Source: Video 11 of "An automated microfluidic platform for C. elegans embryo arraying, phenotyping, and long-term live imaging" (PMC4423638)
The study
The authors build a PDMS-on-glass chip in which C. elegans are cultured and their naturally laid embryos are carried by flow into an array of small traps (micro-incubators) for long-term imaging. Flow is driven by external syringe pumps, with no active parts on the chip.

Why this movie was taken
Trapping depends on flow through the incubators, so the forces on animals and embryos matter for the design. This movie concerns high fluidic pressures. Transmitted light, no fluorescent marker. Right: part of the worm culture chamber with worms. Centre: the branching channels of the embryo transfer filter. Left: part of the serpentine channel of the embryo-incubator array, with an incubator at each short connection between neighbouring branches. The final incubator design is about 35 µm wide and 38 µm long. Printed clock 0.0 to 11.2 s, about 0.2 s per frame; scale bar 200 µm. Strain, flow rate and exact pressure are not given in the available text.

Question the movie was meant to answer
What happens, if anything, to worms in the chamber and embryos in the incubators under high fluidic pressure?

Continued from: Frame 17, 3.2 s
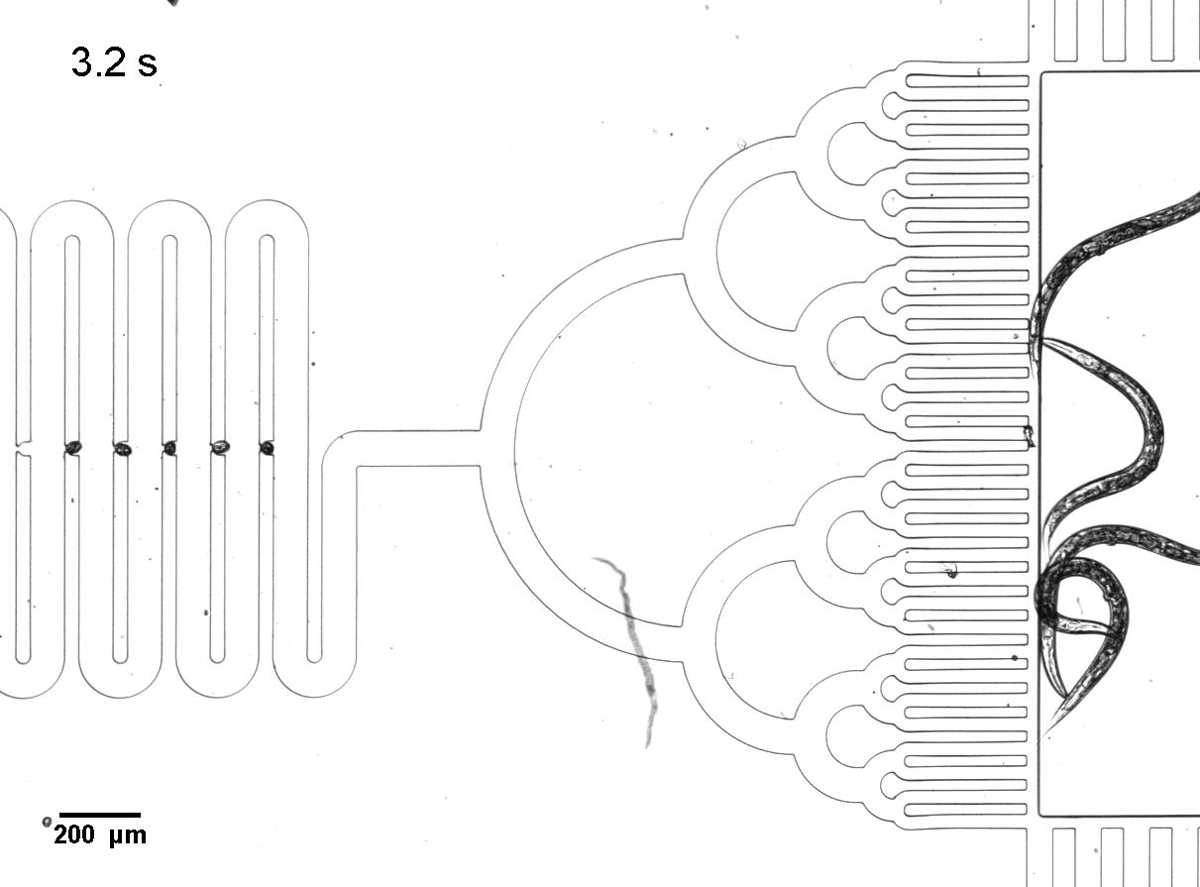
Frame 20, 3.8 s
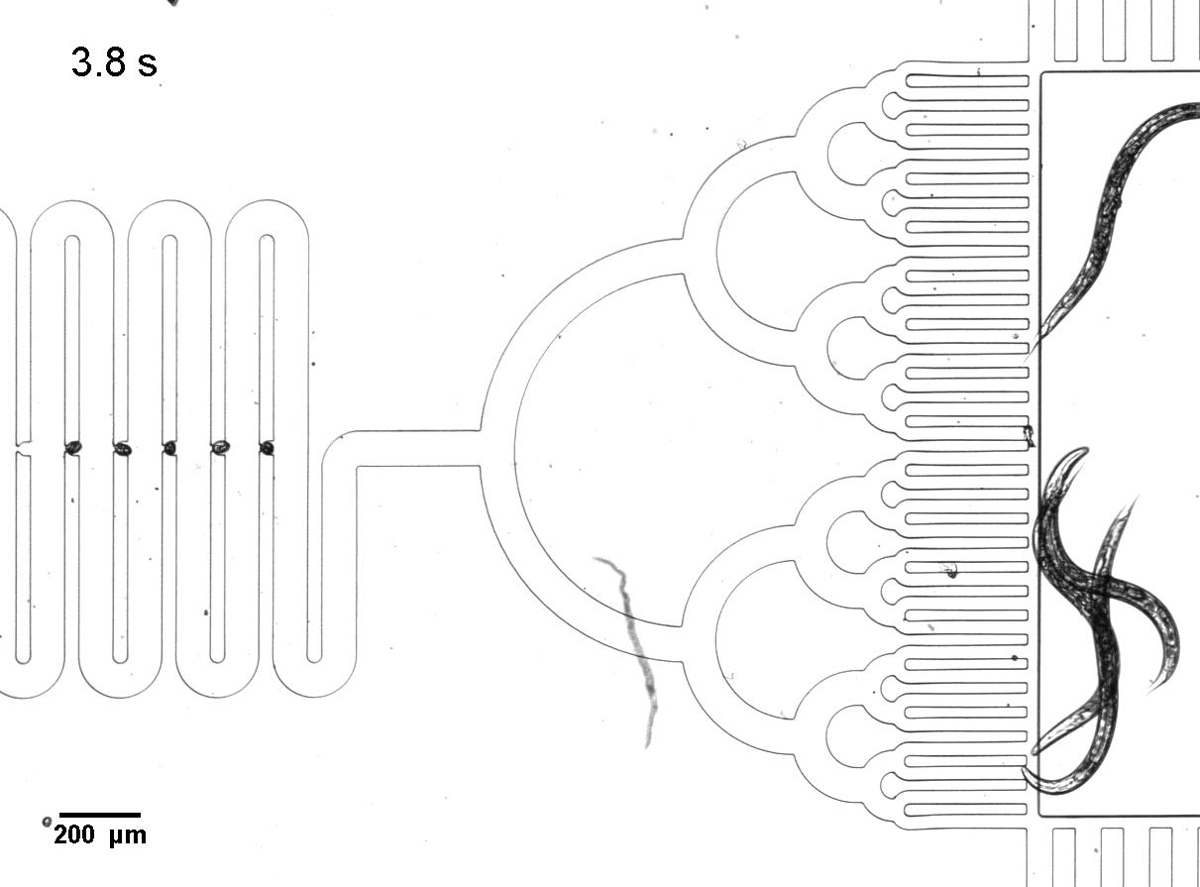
Alternating dorsal and ventral muscle contraction still drives the swimming, shown most clearly by the second adult. Its midbody bow flips from the chamber to the barrier, back into the chamber, and to the barrier again by 3.8 s, a reversal about every 0.2 s. That fits *C. elegans* thrashing, although the sampling is too coarse for an exact frequency. Its blunt head, recognisable by the pale pharyngeal region, swings free at 3.4 s, dips roughly 40 µm into a channel at 3.6 s, and curls back out by 3.8 s, so the body's own stroke probably carries it in and out.

One tapered end from the lower pair also enters a channel at 3.4 s and is no longer that deep by 3.6 s; no midbody follows. The uppermost adult's tail tip stays near the same channel mouths while the rest of its body bends away. This modestly supports a flow pull there, though a low-amplitude tail could look the same.

All five embryos remain seated.

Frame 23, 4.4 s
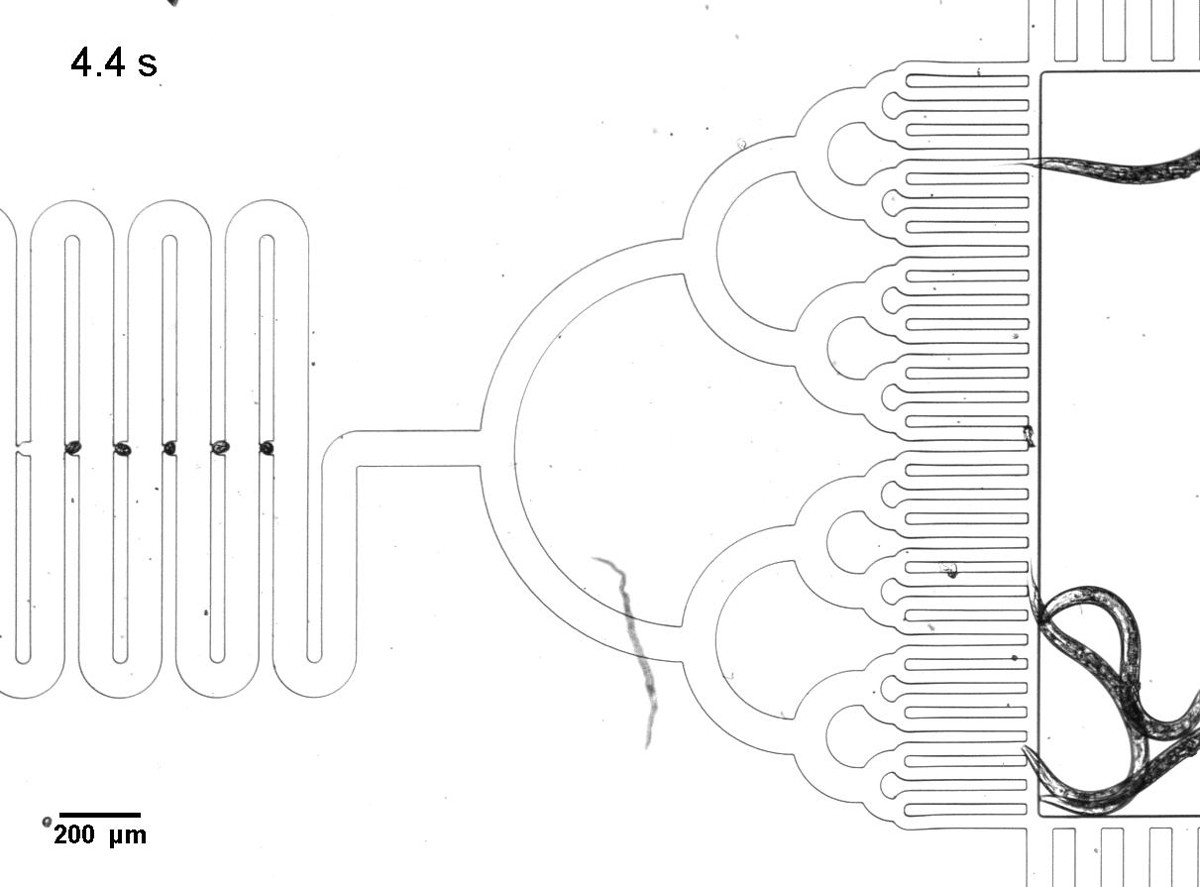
Flow may be guiding the uppermost adult's thin tail into the filter, but it does not hold it. The tail enters one channel by 4.2 s. By 4.4 s it has left, moved about 300 µm along the barrier and threaded roughly 80 µm into another, in line with the channel while the body extends away into the chamber. Two entries in succession strengthen the case for a flow pull on this slender end, although its own stroke could aim it there. Relocating within 0.2 s shows that swimming still overcomes any suction.

Among the lower animals, one head lies about 80 µm inside a channel at 4.2 s and is back at the mouth by 4.4 s, as its body bends up from the chamber floor. Another animal's front coils tightly, then opens into a broad arch, so strong one-sided contraction still relaxes normally. Only tapered ends enter; the wide midbodies stay in the chamber, visibly intact.

The embryos remain trapped but are starting to feel a load. At 4.4 s they have shifted toward their outlets by a few tenths of a micrometre to about 1 µm, after holding still, and the chamber walls have just begun to bulge. Pressure is therefore probably starting to rise.

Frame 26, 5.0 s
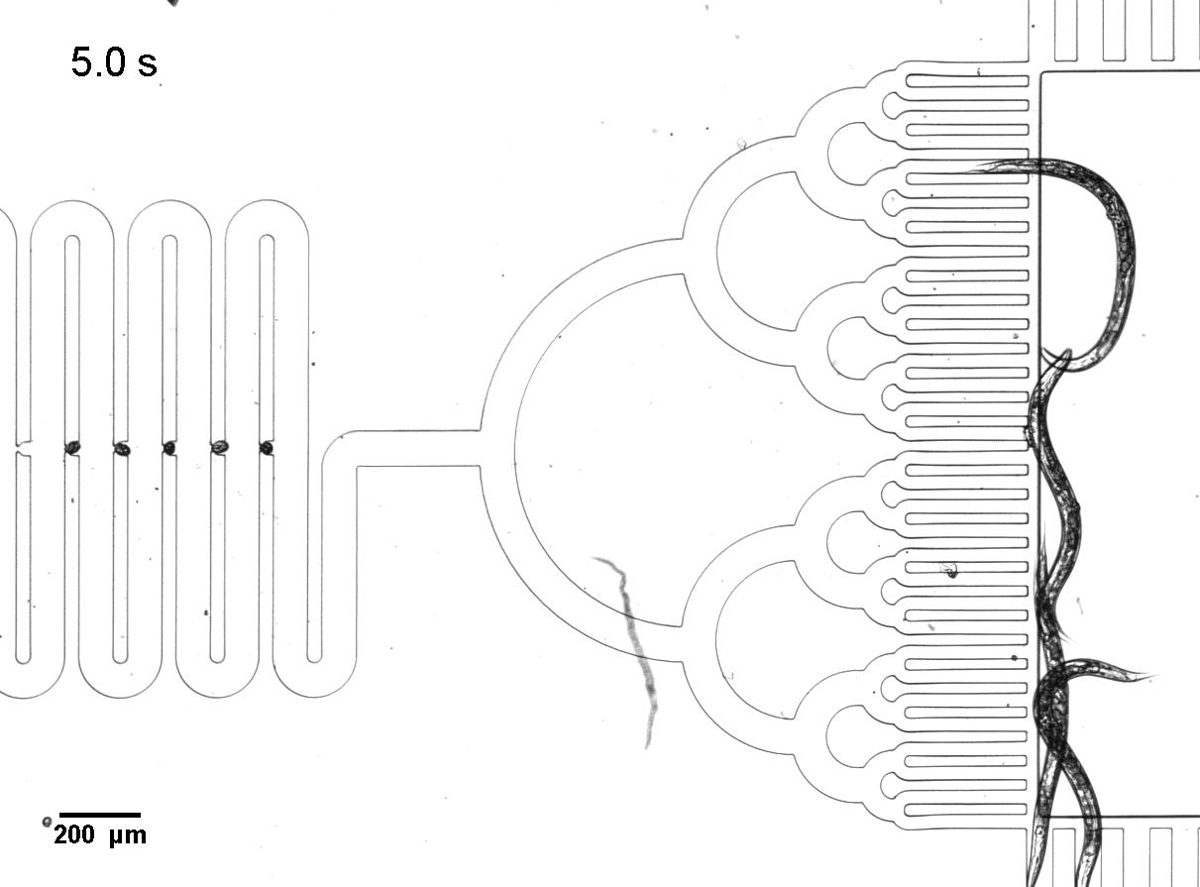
Rising pressure may now be holding one slender tail, although flow still doesn't pull in the body. The uppermost adult's tail stays in the same channel from 4.4 to 5.0 s, and its hair-fine tip deepens from about 80 to roughly 180 µm. Meanwhile its front half swings from beyond the chamber's upper wall to well down along the barrier, almost reversing between 4.8 and 5.0 s. At 4.4 s I said flow did not hold this tail; such sustained retention now favours suction, perhaps aided by wall contact. The body muscle forward of the tail still works, and the wide midbody stays out.

The adult below advances headfirst along the barrier, its probable vulval bump moving about 180 µm by 5.0 s as its hooked front straightens. This suggests undulation produces forward thrust beside the wall, with flow possibly contributing. A neighbour ties itself into a loop at 4.8 s and opens it within 0.2 s, with no visible injury.

All five embryos are still trapped but have begun to creep toward their narrow outlets, most by about 2 µm since 4.2 s, while the chamber's soft walls bulge outward by about 1 µm. The two changes together point to a growing load.

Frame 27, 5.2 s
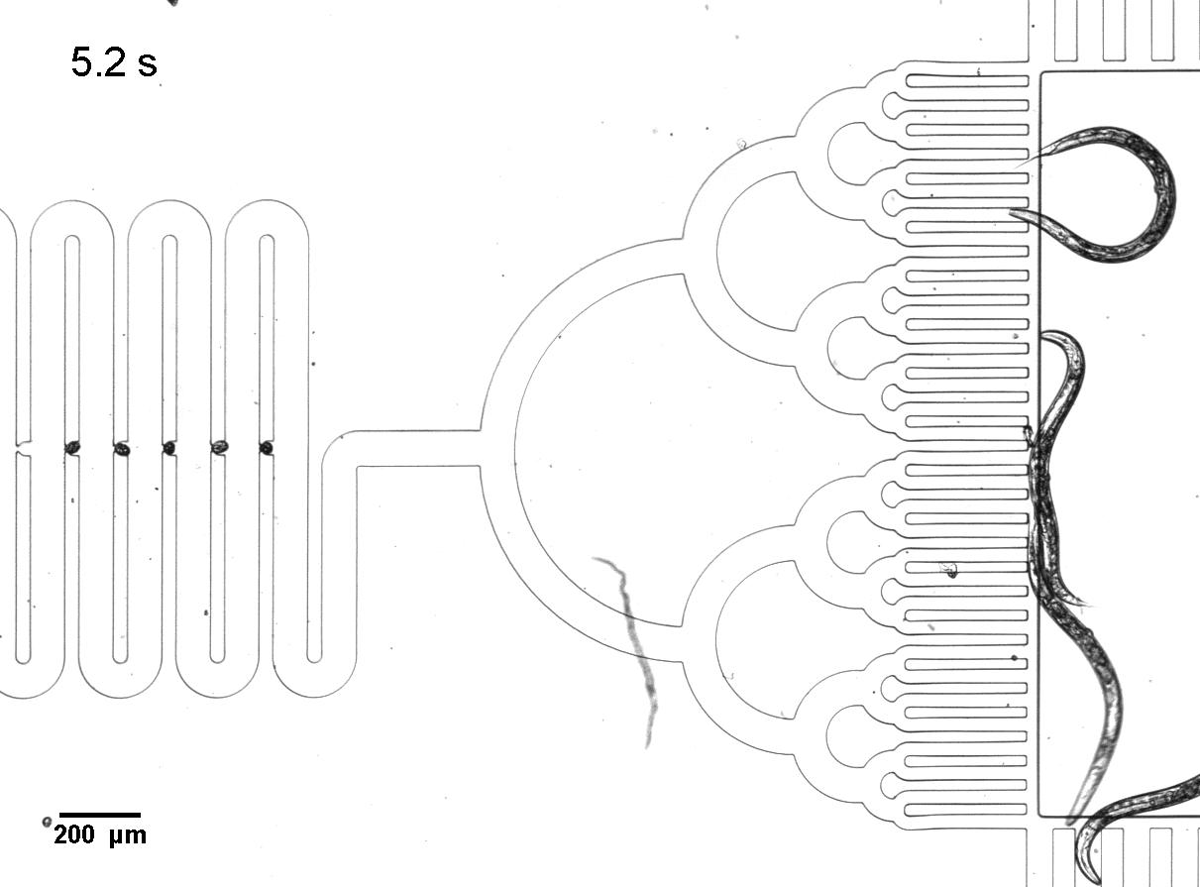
Body bending now largely overcomes the tail retention I described at 5.0 s, so suction there still yields to muscle. The uppermost adult bows its midbody into the chamber, and its tail slides out to roughly 30 µm deep, about 150 µm shallower than 0.2 s ago. The same stroke swings its head about 40 µm into a channel two places below. Both tapered ends are now in the filter, yet the egg-bearing middle arches away from it, so drag is not controlling the animal's posture.

The second adult keeps advancing headfirst along the barrier: its probable vulval bump and its tail both shift about 75–85 µm as its midbody bend flips toward the wall. This supports undulatory thrust, as flow into the channels would not obviously carry it along them.

The lower pair separates; one straightens into a shallow wave and its neighbour now bends around the chamber floor. Their cuticles look intact. All five embryos stay in their traps, still about 2 µm deeper than at 4.2 s, so the load that began to push them has not gone away.

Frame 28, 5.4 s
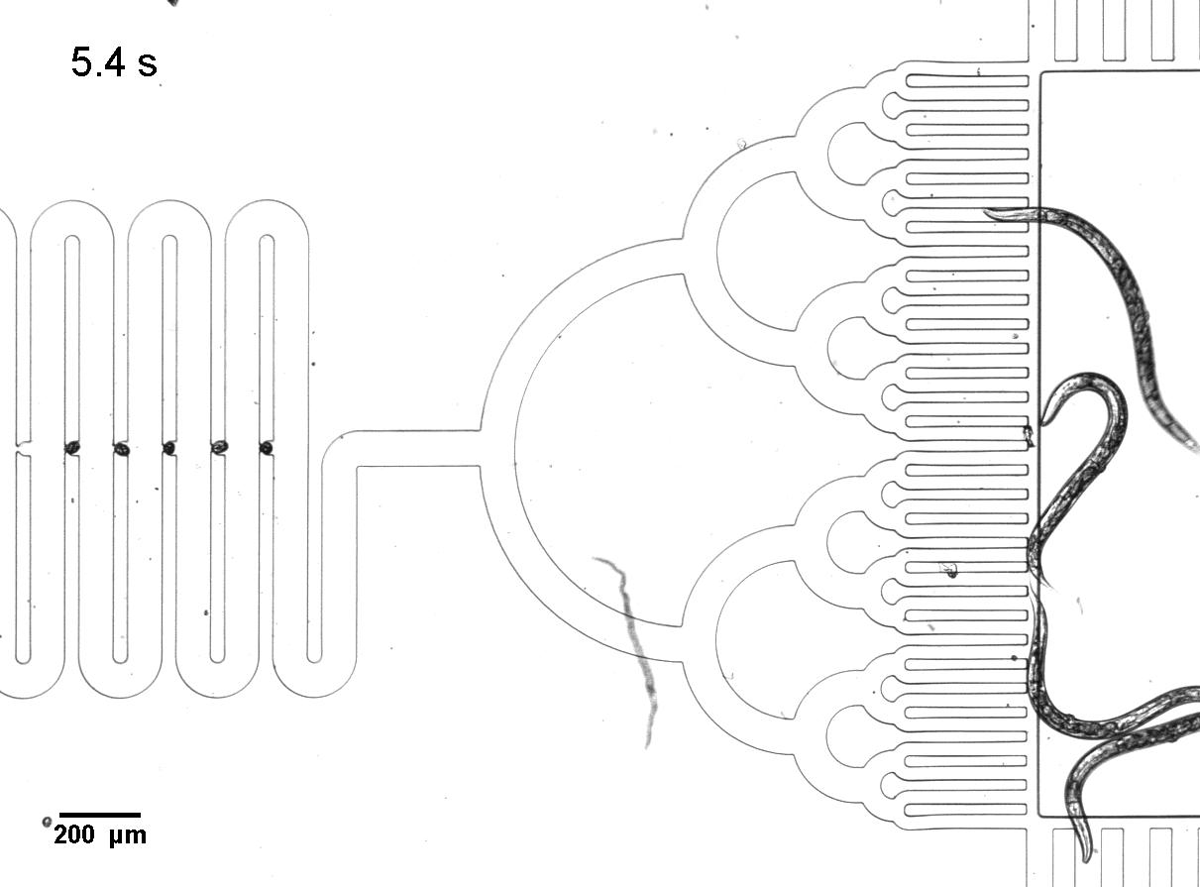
The uppermost adult unbends from its loop, and this stroke probably both frees one end from the filter and drives the other deeper. The head, about 40 µm inside a channel at 5.2 s, is now roughly 110 µm deep. The tail has left its channel and swung some 800 µm into the chamber. One end advances as the other escapes, so suction cannot explain the whole movement, although it may have helped the entry. The inserted end is blunt with a pale pharyngeal region behind it, unlike the hair-fine tip that left, so head and tail can still be told apart. The wide midbody stays out.

The second adult breaks off its advance along the barrier: its front bows into the chamber and hooks back, carrying the head roughly 200 µm toward its own tail. The adult below also reverses its curve, sweeping its pale front from the chamber floor out of view while its tail trails along the barrier. Both changes fit half-strokes of intact muscle.

All five embryos remain trapped but keep creeping toward their outlets, most now 2–3 µm deeper than at 4.2 s.

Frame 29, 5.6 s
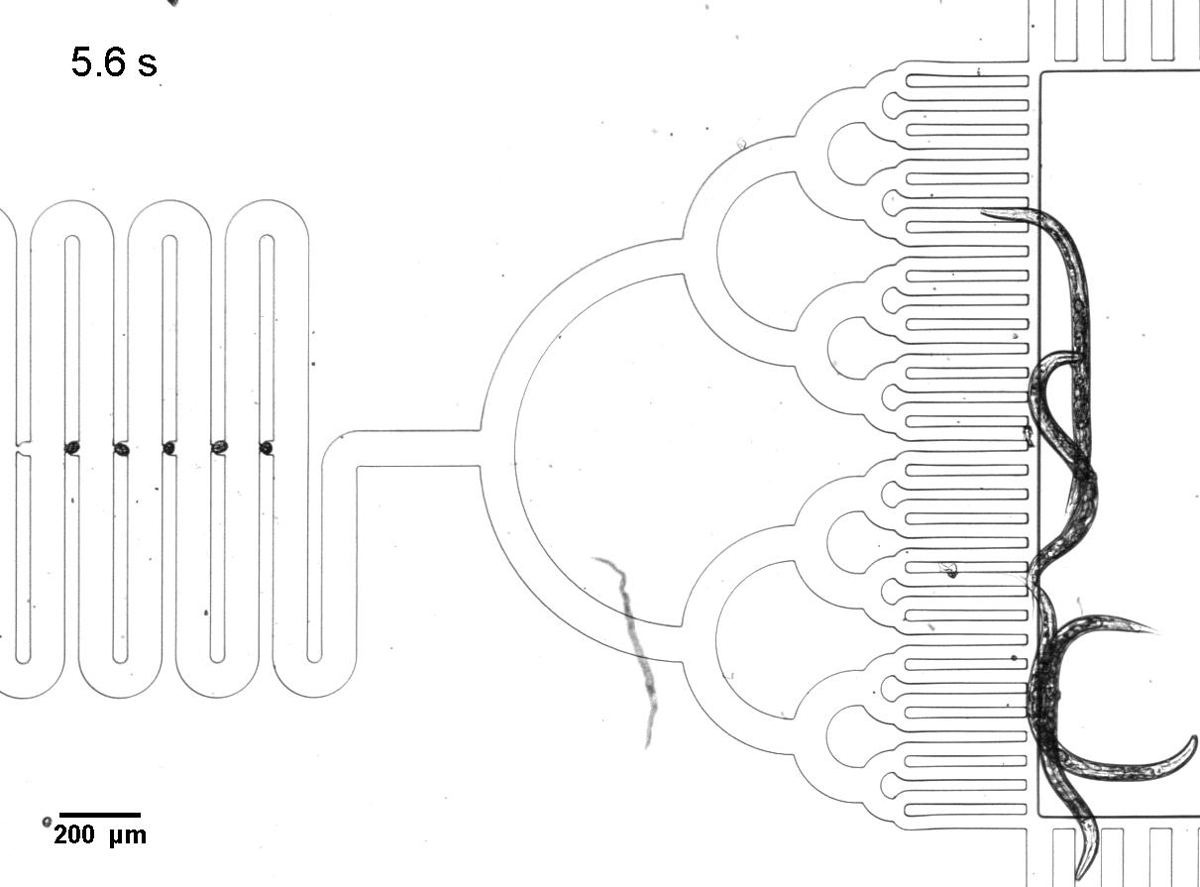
Muscle swings the rest of the uppermost adult around while its head stays in the filter, so weak suction or channel contact may be holding that end. The body flips from a broad chamber bow to lying along the barrier, and its free tail sweeps back about 350 µm. The inserted head stays roughly 110 µm deep, tapering to a blunt lip rather than to a hair-like tail tip.

The second adult reverses its front bend, turning its head from the barrier into the chamber, as expected when dorsal and ventral muscles alternate.

The lower pair now press together along several channel mouths. Their overlap makes it hard to assign every end, but neither egg-bearing midbody enters the filter. Flow could be helping to gather them there, yet one front and one slender rear curl away into the chamber, so drag does not dominate.

All five embryos remain trapped, most now about 3 µm deeper than at 4.2 s, and the chamber walls go on bulging, so pressure is probably still building.

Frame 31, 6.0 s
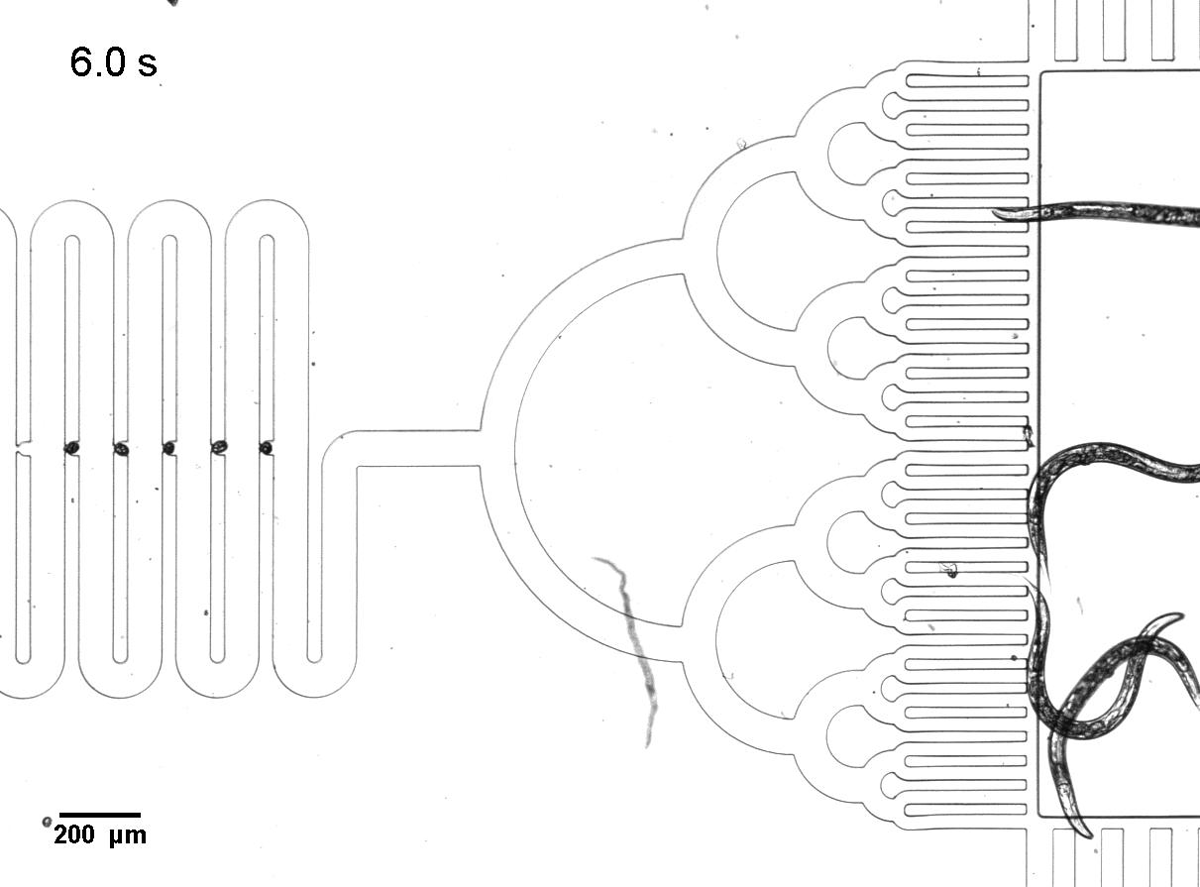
The uppermost adult keeps its head in the same filter channel while its body muscle swings everything else around: by 6.0 s the body has lifted off the barrier and stretched nearly straight across the chamber, in line with the channel. Suction or wall contact may be retaining that end, but it becomes slightly shallower, at roughly 85 µm, and its tip hooks. The free end shows its hair-fine tail at 5.8 s while the inserted end is blunt, which confirms that the head is the end inside.

The pressed-together lower pair has separated along most of its length, so any flow gathering them was not lasting. One curls into a near-ring at 5.8 s and reopens by 6.0 s; its neighbour bows its midbody away from the filter. The slender tails of the second adult and the ring-forming animal linger near the channel mouths while their fronts sweep freely, consistent with either a mild pull or low-amplitude posterior bending.

All five embryos remain trapped but sit 3–4 µm deeper than at 4.2 s. The chamber's upper and lower walls have each moved out about 2 µm, so the load is probably rising steadily.

